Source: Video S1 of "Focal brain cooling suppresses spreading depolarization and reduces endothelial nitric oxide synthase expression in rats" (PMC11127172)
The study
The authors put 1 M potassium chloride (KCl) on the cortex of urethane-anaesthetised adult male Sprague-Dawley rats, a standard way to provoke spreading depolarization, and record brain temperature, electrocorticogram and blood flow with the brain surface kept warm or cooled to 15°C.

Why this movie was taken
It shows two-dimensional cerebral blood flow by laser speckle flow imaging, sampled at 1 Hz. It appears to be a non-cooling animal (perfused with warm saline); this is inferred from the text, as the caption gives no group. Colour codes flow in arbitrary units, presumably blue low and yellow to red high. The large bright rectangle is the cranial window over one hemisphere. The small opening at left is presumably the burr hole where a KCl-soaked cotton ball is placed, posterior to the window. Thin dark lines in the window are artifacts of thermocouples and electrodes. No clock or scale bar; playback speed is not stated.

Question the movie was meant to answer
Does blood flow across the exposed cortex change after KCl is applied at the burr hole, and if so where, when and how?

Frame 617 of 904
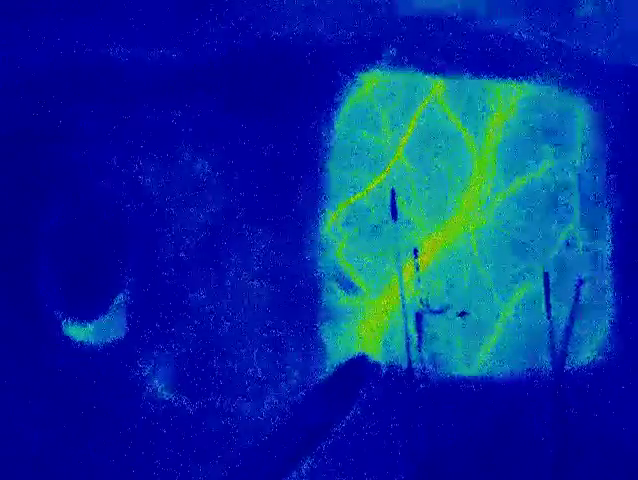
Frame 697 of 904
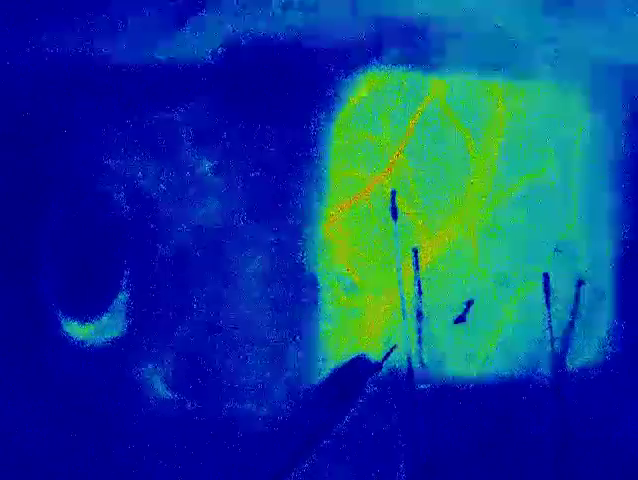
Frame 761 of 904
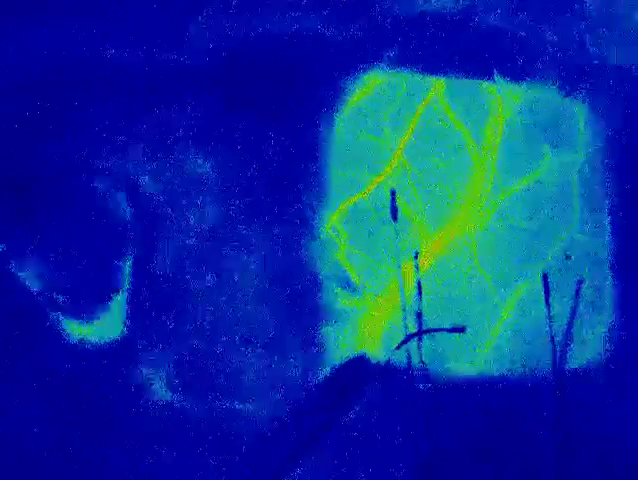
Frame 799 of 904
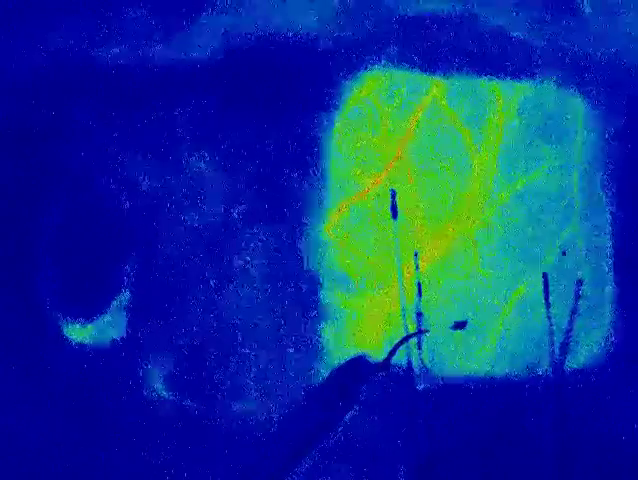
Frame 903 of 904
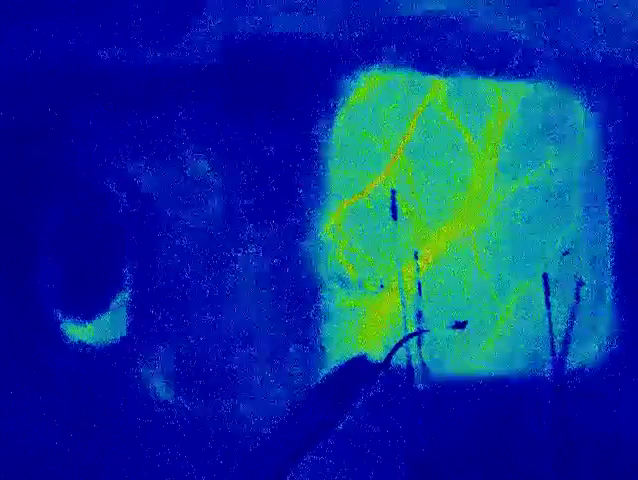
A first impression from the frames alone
The anterior response fails after the longest rest, while the posterior response is strong. Seen: the last wave follows the longest gap noted (about 78 frames, against a usual 25 to 60). At frame 877 posterior tissue and the narrow vessel are strongly hyperaemic up to the trunk, but most anterior tissue stays at its lull level, and it is still low at 903. Established: refractoriness after spreading depolarization eases with time. Inference: leftover refractoriness from the previous wave is therefore a poor explanation. Anterior tissue may have become less able to conduct the depolarization, or the depolarization may have crossed while anterior arterioles no longer dilated (uncoupling). A depolarization crossing without hyperaemia would mean that flow imaging undercounts waves.

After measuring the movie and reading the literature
Last blood-flow wave fades before reaching anterior cortex
In one rat given potassium chloride repeatedly, the last wave of raised blood flow is strong at the back of the window but dies out towards the front; a few earlier waves also stopped part-way, and electrical traces matched to the first half of the movie suggest, but do not prove for the last wave, that the depolarization itself failed to spread.

What cannot be tested comes first. The decisive test, a DC record of both electrodes during the last wave, is not published; Fig. 3 ends, by my alignment, near frame 397. The cause of this failure is therefore inferred.

The failure itself is seen. The last wave is strong in posterior cortex, then shrinks along its front and is lost: lateral 52-62 falling to 12 and 3, mid lost at or just before the broad trunk. Against 64 wave-free windows the anterior response is at noise in the mid strip, marginal medially and small but real laterally. The previous wave crossed by the same measure, and the movie lasts long enough. So it fades; it does not stop at a sharp border everywhere.

The framing needs correction. The posterior gap was the longest, but lateral anterior cortex had rested longer, 96 against 75 frames, before wave 796, which crossed; medially the ranking depends on threshold. Nor is the failure unique: 3 of 21 events failed anteriorly in all strips, and 381 failed in mid and medial cortex while the lateral side responded. Earlier waves crossed after 24-58 frames, so simple refractoriness is a poor sole explanation, as the reader said.

For propagation block rather than uncoupling, the evidence is indirect. Fig. 3 matches the first 11 events at about 5 s per frame. Distal DC deflects on 6 of 11, those with the largest nearby flow in two of three regions tried, nearly so in the third; 0 of 11 show distal DC without flow; and one, 381, has proximal DC with flat distal DC and flow. Against this, DC is insensitive: it is flat in several events with clear flow, and at the proximal electrode the match is imperfect. A flat trace is thus weak proof of no depolarization.

The idea of progressive loss is also weaker than it first looked. Anterior amplitude falls with order over all events, but not significantly after frame 400, and 796 crossed. A weaker source is a possible contributor, since posterior amplitude at 871 was lower than at 796 in mid and medial strips, and lateral anterior amplitude follows posterior amplitude.

I favour failed spread at about 70%, in this animal only. The source paper does not describe partial waves in warm animals, though Fig. 3 shows proximal-only ones. The kind is known: heterogeneous recurrent KCl waves (PMC7393358), modelled bypassing (PMC3882242) and incomplete laminar invasion (PMC5742611). What remains is one more example.

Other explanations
1. Vascular uncoupling (depolarization crossed, no dilation): about 12%. Against: 0 of 11 aligned events show DC2 without flow, and anterior vessels dilated one wave before. For: the last wave has no DC trace, and DC2 is insensitive. Not excluded.
2. Simple time-since-wave refractoriness: about 5% alone. Earlier waves crossed after 24-58 frames; here rest was about 75. Slow recovery lasting longer belongs to the best explanation.
3. Superficial or partial-depth depolarization with little flow: about 8%; cannot be separated without depth recording.
4. Weaker or displaced source after cotton handling at about 761: a contributor I cannot rule out. My earlier statement that posterior amplitude at 871 equals or exceeds 796 holds only laterally (59 against 52); it is lower in mid (52 against 60) and medial (14 against 27). Laterally anterior amplitude tracks posterior amplitude over all waves (rho 0.51, p=0.019), not significantly in mid (0.29) or medial (0.32). Against it as sole cause: with posterior lateral 59 the anterior was 9, whereas wave 185 (33) gave 41.
5. Artefact or raised lull: under 3%; flashes removed, and wave 796 rose from a similar lull.

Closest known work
Nearest: PMC7393358 (opened by passages). Mouse flow imaging; continuous KCl gives heterogeneous recurrent waves not explained by interval, and it warns that flow may not equal electrical spread. Same: flow mapping, continuous KCl, interval not predictive. Differs: measures direction, not arrest.
PMC3882242 (opened by passages). Model: slow recovery makes later waves bypass an area; it cites experiments in which successive waves cross or bypass the same cortex. Differs: simulation.
PMC5742611 (opened by passages). Rat, continuous epipial KCl: recurrent SDs often fail to invade deep layers. Differs: vertical failure, no flow.
PMC10676372 (opened by passages). Rat partial versus full SDs, laminar and electrical.
Kaufmann 2017 and the experimental papers cited by PMC3882242 were not opened.
LEFT AS NEW: only the example itself, a warm rat in which a wave after 6 min rest faded anteriorly, and the alignment of this movie to Fig. 3.

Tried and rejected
First jet decoding was poor (residual 81), replaced (0.03). Flash frames mimic whole-window rises and were removed. Rest as predictor of anterior amplitude: negative in every strip, confounded by order. Order trend re-run without first and last waves: lateral and mid survive (p=0.010, 0.014), medial does not (0.079); after frame 400 none does. Crossing threshold varied 5-20: the rank of the last rest changes in mid and medial. DC-flow match repeated at the proximal electrode: significant but imperfect. Hidden anterior wave at 825-870: none found. Movie ending too early: no. Video S2 rejected as control. My earlier claim about posterior amplitude at 871 was wrong outside the lateral strip and is withdrawn. DC peaks were read by eye; tests are unadjusted for ROI choice.

